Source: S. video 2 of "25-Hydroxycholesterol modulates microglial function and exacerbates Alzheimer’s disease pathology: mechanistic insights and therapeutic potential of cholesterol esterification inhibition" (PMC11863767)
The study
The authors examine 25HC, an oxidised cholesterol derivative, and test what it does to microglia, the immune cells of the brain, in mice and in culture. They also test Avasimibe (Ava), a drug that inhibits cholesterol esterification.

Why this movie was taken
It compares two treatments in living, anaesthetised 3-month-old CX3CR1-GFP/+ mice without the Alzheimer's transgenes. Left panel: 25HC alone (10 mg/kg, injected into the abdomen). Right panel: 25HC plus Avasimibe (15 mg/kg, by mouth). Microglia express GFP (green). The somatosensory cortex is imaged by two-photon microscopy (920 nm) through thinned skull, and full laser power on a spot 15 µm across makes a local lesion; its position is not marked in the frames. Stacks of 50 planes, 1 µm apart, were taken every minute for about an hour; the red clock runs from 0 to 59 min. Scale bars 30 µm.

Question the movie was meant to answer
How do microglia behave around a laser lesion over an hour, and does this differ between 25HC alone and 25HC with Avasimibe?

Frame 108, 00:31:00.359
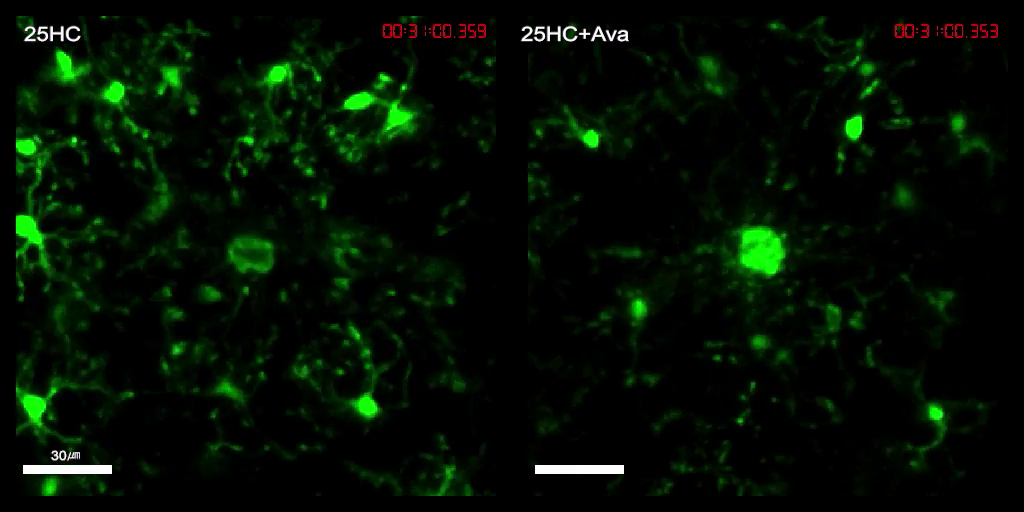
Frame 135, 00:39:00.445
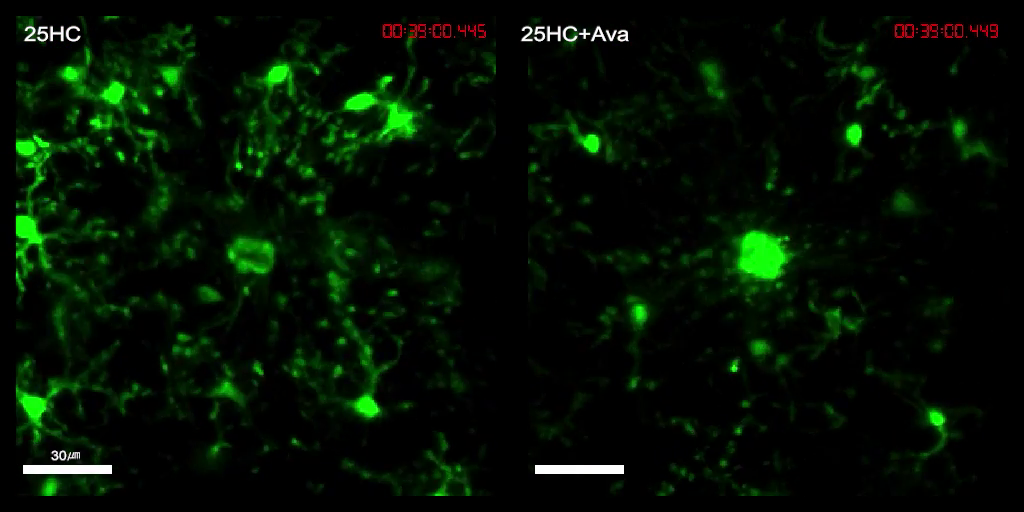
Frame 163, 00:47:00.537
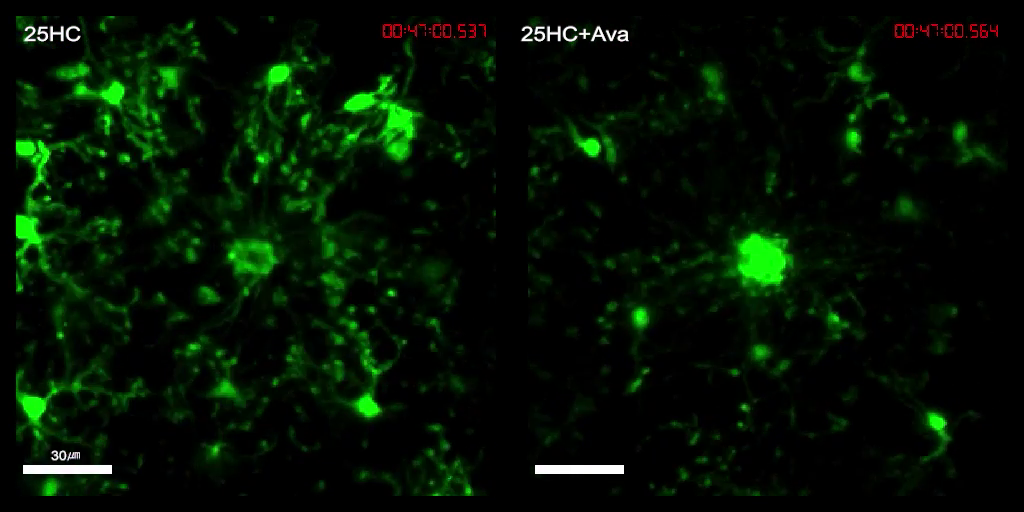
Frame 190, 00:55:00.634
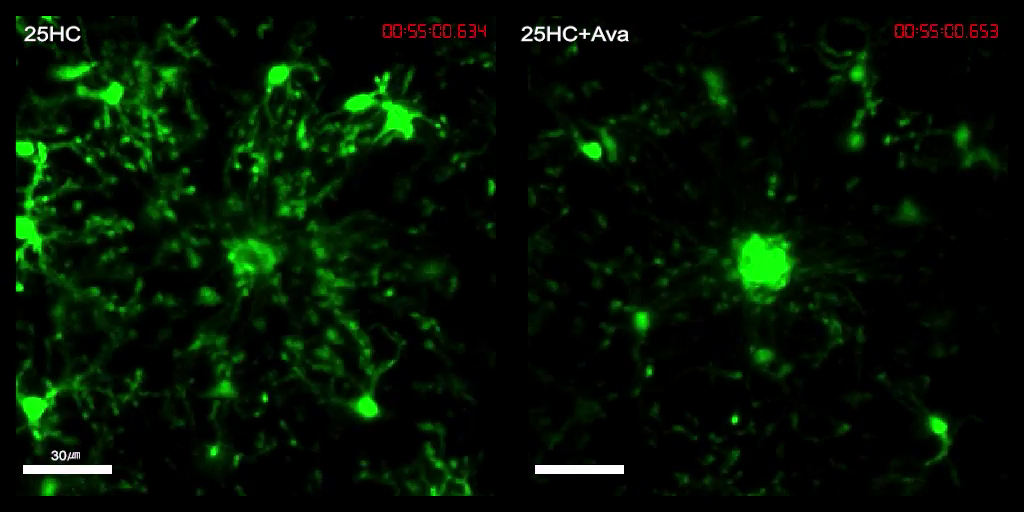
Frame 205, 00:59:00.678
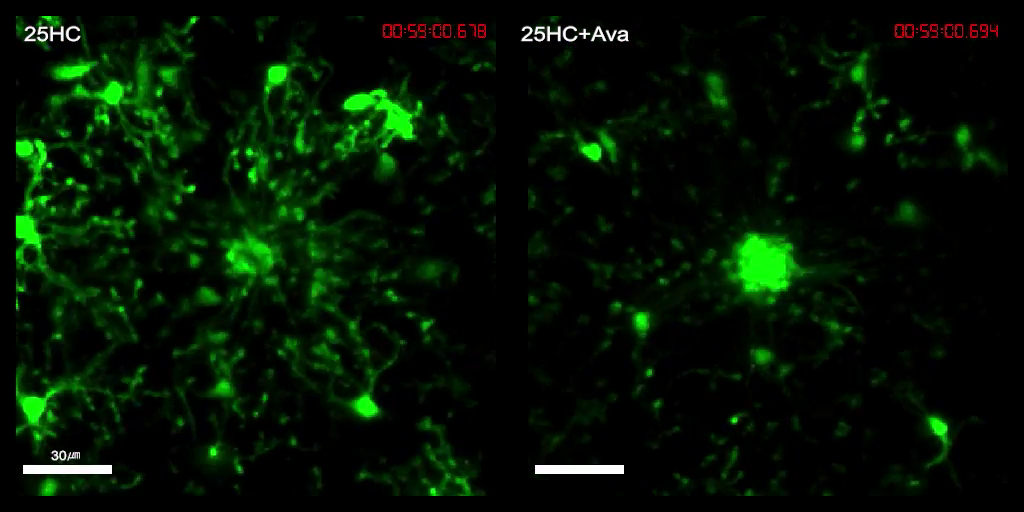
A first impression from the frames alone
A second wave polarises toward the lesion after a lag of about 30 min. Seen: for the first half hour most of these microglia send few processes toward the lesion. From about 31-37 min the upper central cell puts out near-parallel bulb-tipped branches. By 47-59 min strands radiate around the whole shell. Known: a brief ATP/ADP pulse normally recruits processes within minutes. Inference: a signal that was only weak and fading should not produce a stronger, better organised response late on. This suggests a persisting or renewed cue (relay release by the first responders or astrocytes, or spreading cell death), or slow recovery of responsiveness in 25HC-exposed cells. It would recast the phenotype as delayed recruitment rather than failed recruitment.

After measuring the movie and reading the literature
Late microglial fan is steady approach, not second wave
In one mouse given 25HC alone, microglial branches end up fanned around a laser wound by an hour, but branches were already moving towards it during the first half hour on every side measured and did not speed up afterwards, so this movie gives no sign of a second signal.

What cannot be tested comes first. There are no raw z-stacks, ATP sensor or purinergic blockade, so the proposed second signal was not tested directly. Tips were not tracked one by one. Everything below concerns one lesion in one 25HC-treated mouse, with five comparison panels in two other movies and one beside it.

The late picture is real. By 47-59 min the upper central cell carries near-parallel bulb-tipped branches and strands surround the shell.

The half-hour wait is not supported. Branches below the upper cell are visible at 13-15 min and long by 23-28 min. Inward movement during the first 30 min is above zero in 4 of 4 sectors and rises after 31 min in 0 of 4; it falls in the lower right. The measure was challenged: 0 of 8 false centres showed comparable sustained inward flow, a real frame artificially brightened and shifted gave zero, and twenty planted bright tips starting at 31 min gave a clear step. Fewer or dimmer tips could be missed.

Several measurements point the other way. Threshold occupancy in three sectors turns up only after about 20-30 min. Raw intensity and radial alignment climb again at 40-50 min. Inner-ring flow dips and rebounds at 48-60 min, and the left sector is too noisy to exclude a late doubling. The panel also brightens, 1.7-fold even far from the lesion, and shifts about 3 um, which can hide early dim branches; the cause of that brightening is unknown.

Elsewhere, no panel shows a step up in flow after 31 min: 0 of 5 in the other movies and 0 of 2 here. TG_Ava does gain intensity and alignment late, without a flow step. Both vehicle panels form a radial fan.

The source paper shows this field in Fig. 5B and plots its group in Fig. 5C as a near-linear rise; the other 25HC group flattens (Fig. 2C). No lag is mentioned in the passages searched. The nearest work I opened, PMC7769883, already describes a near wave plus farther sustained movement in control mice, and late convergence without P2Y12.

I hold a single continuing approach at about 80%. What remains as a lead is persistence: late flow is 0.060 and 0.043 um/min in two 25HC panels against 0.021 and 0.023 in two vehicle panels. Cohorts differ and Fig. 2C disagrees, so it is weak. A relay or recovered responsiveness would need the lag, and the lag was not found.

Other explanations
1) Relay or renewed cue (responders, astrocytes, spreading death): needs a step in inward flow near 31-37 min and a purinergic or ATP test. The step was tested and absent in 4 of 4 sectors; ATP sensing, apyrase and P2Y12 block cannot be run. The inner-ring rebound at 48-60 min is the hint for it. About 6%.
2) Late recovery of 25HC cells: needs little early movement. Early flow is above zero in 4 of 4 sectors, and the other 25HC panel is fastest early (0.113, 0.061, 0.051, 0.043). About 5%. The left sector alone could fit.
3) Branches drifting into the imaged depth: needs z-stacks, not available. Field brightening and drift favour some contribution; brightening alone gives no flow. As the whole explanation about 9%.
4) 25HC prolongs convergence without a wave: late flow 0.060 and 0.043 (2 of 2 25HC panels) against 0.021 and 0.023 (2 of 2 vehicle). Against: Fig. 2C shows 25HC flattening; cohorts differ. Undecided, and compatible with the best explanation.

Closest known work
Nearest, PMC7769883 (opened): in vivo laser injury for about 1 h. Same: control microglia show a near wave (within ~45 um, 20-30 min) and farther movement sustained through the session; P2Y12 knockouts move early, pause about 40 um out, converge late, with more directed movement than controls at 34-62 min. It cites Haynes 2006 (not opened). Differs: no 25HC or Avasimibe. Left as new: only whether 25HC prolongs the approach, which 2 against 2 panels cannot establish.
PMC4647842 (opened): LRRK2 G2019S microglia show a delayed tendency to isolate a laser wound, about 25 min of imaging; no 25HC.
PMC7198715 (opened): age and diet alter directed process movement towards an ATP pipette; no laser lesion.
PMC7298825 (abstract opening only): 25HC and microglial IL-1beta; no process imaging mentioned there.

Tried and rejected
Fixed-threshold occupancy gave late onsets in three sectors; it tracks brightness, so it is reported as contrary but weighted low. Integer-lag radial correlation was dominated by static structure. Fixed-box soma intensity was spoiled by drift, replaced by tracked somata. The first dense-flow run returned nothing. The first synthetic step moved a sparse whole field, too easy, so it was repeated on real texture with 20-60 tips.

